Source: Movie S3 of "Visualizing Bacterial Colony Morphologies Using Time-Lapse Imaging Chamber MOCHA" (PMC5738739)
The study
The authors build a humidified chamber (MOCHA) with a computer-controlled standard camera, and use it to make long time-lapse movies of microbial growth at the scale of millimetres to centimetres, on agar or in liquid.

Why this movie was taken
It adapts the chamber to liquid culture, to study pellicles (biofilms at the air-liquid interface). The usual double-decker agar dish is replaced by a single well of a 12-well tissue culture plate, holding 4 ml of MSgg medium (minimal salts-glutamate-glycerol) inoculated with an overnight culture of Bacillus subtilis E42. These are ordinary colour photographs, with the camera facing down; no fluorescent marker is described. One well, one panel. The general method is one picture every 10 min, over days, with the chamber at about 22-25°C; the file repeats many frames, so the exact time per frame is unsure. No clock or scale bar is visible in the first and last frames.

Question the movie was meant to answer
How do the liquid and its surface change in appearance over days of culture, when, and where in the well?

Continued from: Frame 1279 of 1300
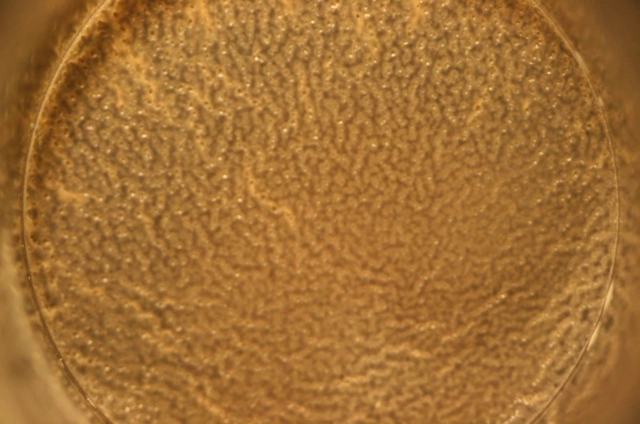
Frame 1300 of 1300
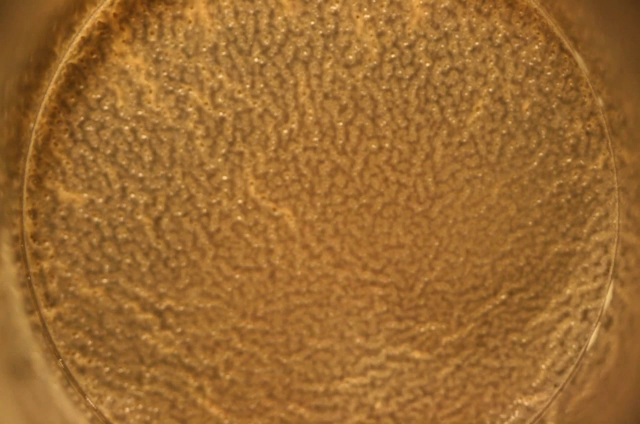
The pellicle barely changed: its cells and matrix keep the same maze, faint ridges and central strand, and the sheet moves by less than 0.1 mm, over about 3.5 h at the 10-min schedule. The glints do not recover from their recent decline. The film still meets the wall around nearly all of the rim in view, except at the bright sliver, now about 1.3 mm long, where its edge has probably begun to pull away.

The movie therefore ends with an aged but cohesive film, with no visible dispersal, sinking or collapse. Across the well, the culture first clouded and streamed, then formed a grainy film that buckled nearly everywhere within a few hours while the sheet shifted sideways. Those folds held for days, probably gained pigment and then faded, most strongly around the centre. After the low point, a fine maze replaced them and kept strengthening. Growth under confinement probably drove the first relief. Ageing, wetting and softening of the matrix probably shaped the second, but the movie cannot separate swelling from slow lysis, or show how many cells have become spores.

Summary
*Bacillus subtilis* cells turned a still liquid culture into a floating sheet. From about frame 680 on, the rim sways slightly with a period of 144 frames, probably a daily warming and cooling of the apparatus. That matches 10 min per frame, so the hours below are probably close to true. The liquid was clear at first, clouded from about frame 55 (9 h), and carried moving streaks from about 76 (12 h), probably swimming cells in bioconvection. By frame 175 (29 h) a grainy surface film had formed. From about frame 200 (33 h) it buckled into a wrinkled pellicle, while the sheet, held at the wall, shifted sideways by about 1.7 mm at its centre. Uneven growth of a film bound by exopolysaccharide and TasA probably caused this, although neither was imaged. The main folds held until about frame 690 (115 h), while the film probably gained brown pigment. Relief then fell to a minimum near frame 800 (133 h). Glints spread from about 745, and a fine maze of grooves formed by 892 and strengthened to the end (217 h, about 9 days). The aged film was still whole, but a bright sliver along the wall grew from about frame 910 to 1.3 mm, probably where its edge was coming away. Matrix softening, swelling, sporulation or slow lysis could contribute to this ageing.

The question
The movie answers where and in what order clearly, and when fairly well if the 144-frame cycle is a day. Clear liquid (frame 1) clouds and streams, then gains a grainy film nearly to the wall by frame 175. Wrinkles arise around the centre and on one side from about 200, and on the opposite side about 2 h later, without a front spreading from the wall. Texture outside the rim is a mirror image of the film in the bare wall, so climbing of the wall is not seen. The folds are stable through about 661 (see 496). They fade from about 690 to 800, most strongly around the centre and least on the side toward which the sheet had shifted. A finer maze, averaging about 0.45 mm across nearly all of the well, replaces them (892-1300). Once the film covers the surface, the liquid below can no longer be followed. One well cannot show how reproducible this is.

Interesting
1. Streaks come before the film (frames 76-170). They are probably oxygen-seeking swimmers: elsewhere, similar streaks are missing from non-swimming and non-chemotactic mutants (PMC6499031). I am fairly sure. Repeat a *hag* mutant with E42 in this chamber and measure oxygen, to rule out thermal flow here.

2. The young sheet shifts sideways while pinned at its edge (184-328). Folds lie across the shift ahead of it and more nearly along it behind, so compression was uneven. I am sure of the movement, unsure of the cause. Rotate the well, level it and vary lighting, to see whether the direction follows the culture or the chamber.

3. A second, finer relief replaces the growth folds and grows stronger (850-1300), with little resemblance to the old pattern. Swelling of a softened matrix is my leading guess; in *B. subtilis* colonies, water-absorbing matrix can drive wrinkling (PMC12934947, a preprint). Thinning by lysis is possible. Measure height and thickness by optical coherence tomography, stiffness by rheology, and cell death with a viability dye.

4. Tone deepens (550-800) before and during the loss of relief, and glints spread after it starts (745-1040), first in the outer film. Pulcherrimin and loss of BslA water repellency could explain these; lighting and condensation are alternatives. My confidence is moderate for pigment and low for repellency. Test pigment mutants (*yvmC*, *cypX*) and a *bslA* mutant, measure droplet contact angle through time, and count spores at the same ages.

